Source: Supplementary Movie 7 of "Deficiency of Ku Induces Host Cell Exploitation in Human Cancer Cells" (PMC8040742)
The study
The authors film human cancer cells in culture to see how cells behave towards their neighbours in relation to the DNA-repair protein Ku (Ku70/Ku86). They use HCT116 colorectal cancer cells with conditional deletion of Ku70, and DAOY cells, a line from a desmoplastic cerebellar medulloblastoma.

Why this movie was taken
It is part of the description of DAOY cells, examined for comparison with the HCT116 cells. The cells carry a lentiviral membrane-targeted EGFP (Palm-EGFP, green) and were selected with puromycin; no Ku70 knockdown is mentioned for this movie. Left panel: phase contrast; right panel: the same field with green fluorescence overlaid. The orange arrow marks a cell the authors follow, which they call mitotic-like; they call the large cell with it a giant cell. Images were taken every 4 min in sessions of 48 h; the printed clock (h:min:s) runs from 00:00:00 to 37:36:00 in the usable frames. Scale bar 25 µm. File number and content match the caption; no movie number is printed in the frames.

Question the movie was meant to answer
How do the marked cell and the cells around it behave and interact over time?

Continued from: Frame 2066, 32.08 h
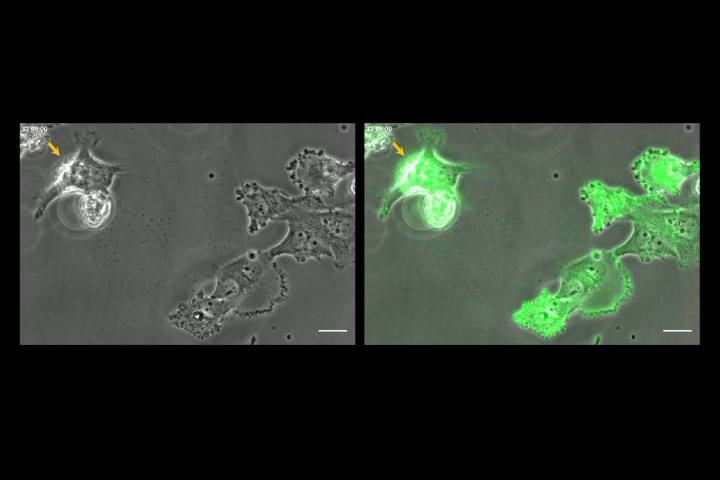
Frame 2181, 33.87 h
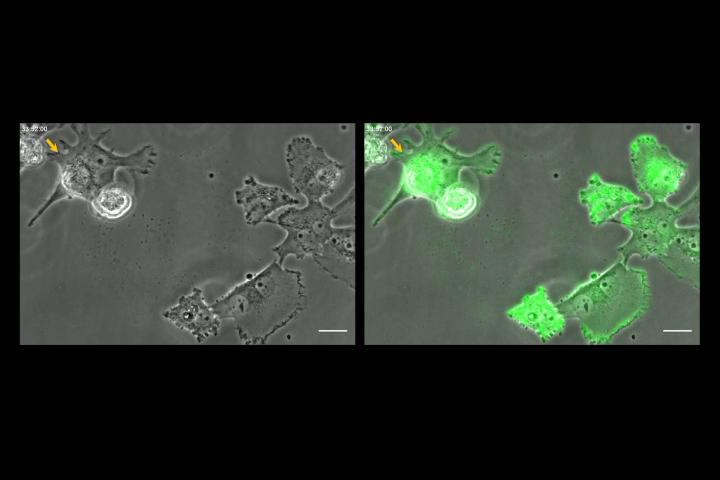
The giant cell is probably dead, and its neighbour recovers beside it. Its clear bubble has now lasted almost four hours, long after an ordinary bleb would usually retract, and swings about the contents from one flank to the opposite upper side while they stay compact and granular. That fits a dead cell rolling with its torn-off membrane, although no viability marker proves it.

The neighbour first pulls into a narrow spindle, largely clear of the dense remnant. It respreads from 32.7 h, touches the remnant again by about 33 h and pushes a fan-tipped arm past it by 33.9 h, so its contraction was reversible. A rounded, Palm-EGFP-rich domain becomes visible beside, and distinct from, a pale nucleus with a dark nucleolus. It could be the marked body, on or inside, or the ring-like perinuclear region this neighbour already had before the body arrived. I see no division.

Elsewhere, the broad two-nucleated cell nearly parts from its bright partner while extending a taut process to the sheet cells, exchanging one contact for another.

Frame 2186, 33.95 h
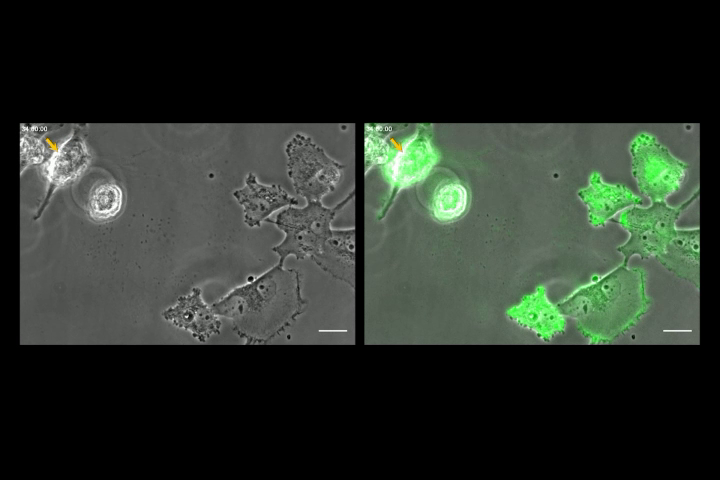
The neighbour snaps into contraction for the second time in two hours. Within 8 min its fan-tipped arm retracts about 50 µm, leaving a faint Palm-EGFP streak, and its body pulls back nearly 20 µm toward the granular cell on its other side, thickening into a phase-bright mass. Adhesions giving way under actomyosin tension would explain this speed; gradual loss of the lamella would not. Its thin lower tail shortens only slightly, so some anchorage holds, and the granular cell may offer another. The earlier recovery suggests repeated contraction and respreading, although mitotic rounding or early death is possible.

The probably dead giant cell is left behind: its compact contents shift only about 5 µm and part from the neighbour, so their recent contact was weak, unlike the linked recoil at 32 h. The bubble swings to the side facing the neighbour, consistent with passive rolling or a membrane tether.

The rounded Palm-EGFP-rich domain is lost in the thickened neighbour, leaving the marked body's fate unresolved.

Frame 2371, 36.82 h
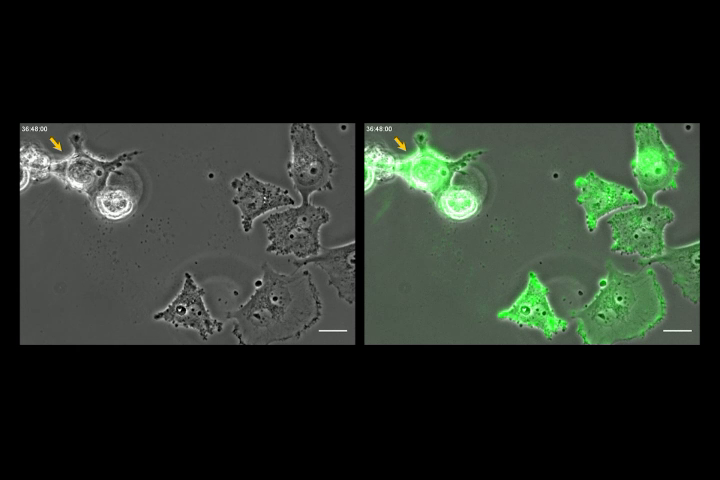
The neighbour reverses its contraction again, so my allowance for early death is weakened, and with no daughters, mitotic rounding now looks unlikely. Its edge puts out short, knobby protrusions by 34.4 h. Several arms follow, the longest reaching past the dead cell by 35.4 h, probably through actin growth and new adhesions. Its old lower tail holds until 36.3 h, then is gone by 36.8 h, leaving a faint Palm-EGFP streak, probably retraction fibres; the cell is now strung between the granular cell and its newer arms.

As it spreads, a rounded, granular, phase-bright body about 23 µm across becomes clear by 35.4 h, next to a pale nucleus whose nucleolus is the dark round spot. It is therefore not that nucleus, and its size matches the marked body when last seen as a sphere. It could be the marked body persisting on or inside this cell, as a cell-in-cell arrangement would give; but the neighbour carried a similar ring beside its nucleus before the body arrived, so the match is not proof.

The neighbour regains contact with the giant cell's remnant by 34.9 h, as the bubble swings to the far side. The contents stay compact, further supporting death.

Elsewhere, the broad two-nucleated cell loses its bright partner and then its taut process, and the sheet cells largely part: contacts remain temporary.

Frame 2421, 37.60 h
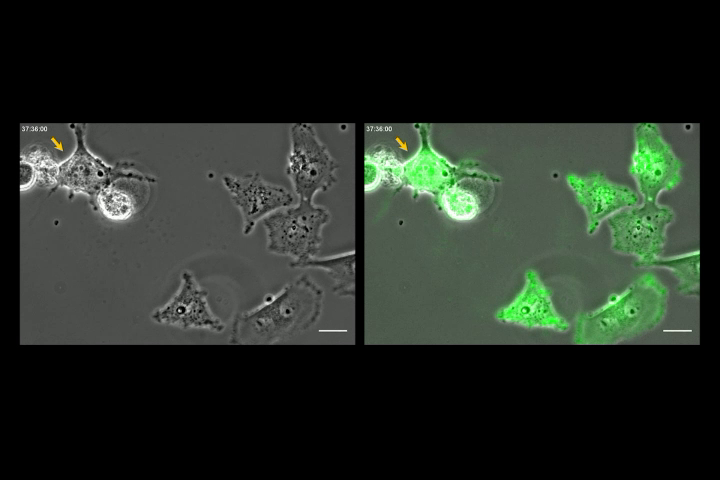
The neighbour keeps spreading and shifts its grip from one arm to others. Its arm above the dead cell first shortens into a knobby stub, then from about 37.3 h forks and re-extends to roughly 35 µm, one branch crossing the bubble. Its upper arm lengthens out of view into a taut cable, probably actin growth followed by actomyosin tension on a new adhesion. The bubble and compact contents persist without recovery, now over seven hours, further supporting the giant cell's death.

The concentric oval flattens into a broad centre with several small nucleolus-like spots, beside the separate large dark nucleolus. This argues against an intact enclosed sphere. It could be a second nucleus, which flattening or fusion of the marked body would supply, or the neighbour's own nuclear region seen more clearly; slight defocus may also blur a boundary. The marked body's fate therefore remains unresolved, and I saw no division.

The broad two-nucleated cell pulls in its spiky edge by 36.95 h, leaving a taut, straight rear opposite a curved lamella, so it polarizes. The sheet cells keep their narrow bridge.

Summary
DAOY cells repeatedly spread on lamellae, contract, and make or break contacts. From the start, a compact, Palm-EGFP-rich body, later shown to be a separate cell, lay on or in a thin giant cell. From about 3 to 21 h it circled the giant cell's nucleus clockwise, more than five turns at up to about 2 µm/min. The nucleus turned the same way, about two turns between 2 and 23 h, whether the body was near or far. The body then travelled to the giant cell's upper and lower margins (22–26 h) without dividing. A nearby cell rounded and furrowed in 2–2.5 h, but ended as one flat cell with two nuclei, so its cytokinesis probably failed.

At about 26 h the giant cell lost its adhesions within one 4-min step and collapsed against a neighbour, bringing the body with it. The body lay over that neighbour by 26.5 h and lost its outline by 27.9 h. The giant cell stayed a tense, phase-bright oval until 29.7 h, then dulled, turned granular and put out a clear balloon that persisted for over seven hours: probable lytic death at about 30 h. The neighbour contracted and respread twice.

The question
Partly answered. The marked cell is mobile, associates closely with a giant cell, circles its nucleus (3–21 h; 8.16 h frame), and roams across it (24.39 h). After the giant cell's collapse it transfers to a neighbour, where the authors' arrow remains (32.01 and 37.60 h). The transfer follows the collapse but comes before the giant cell's visible death by about three hours. Other cells overlap, adhere and separate, mostly without lasting commitment. I saw no division of the marked cell, so "mitotic-like" describes its shape rather than a demonstrated mitosis. The movie does not establish whether it was on or inside the giant cell, or whether it later flattened onto, entered or fused with the neighbour: a rounded body of matching size lies beside the neighbour's nucleus at 35.4 h, but that cell had a similar ring before. Without a Ku comparison, it says nothing about Ku's role.

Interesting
First, the giant cell's nucleus rotates in the same sense as the orbiting cell, at roughly 40° per hour, and slows only after about 23 h. Its speed does not follow the body's distance, so a cytoskeletal swirl in the giant cell may drive the nucleus and help carry the body. I am confident of the rotation, not of its cause. Label chromatin and lamin, compare giant cells with and without riders, and inhibit actomyosin or dynein; confocal z-stacks would show whether the body is enclosed.

Second, the giant cell's adhesions failed almost at once, shortly after the body reached its margin. The collapse is clear; a causal role for the body is speculative. Traction-force imaging with a paxillin reporter, comparing giant cells with and without riders, could test it.

Third, the body lost its outline on the neighbour, and the giant cell ballooned about two hours later, while touched by the same neighbour's arm. Entry, fusion and flattening are all possible for the body. Delayed death after detachment explains the giant cell as well as contact-linked killing, which is only a guess. In entosis, cancer cells do enter neighbours, and some inner cells survive and are released (PMC10907354). Mixing cells with different membrane and nuclear colours, with a viability dye and z-stacks, would separate these.

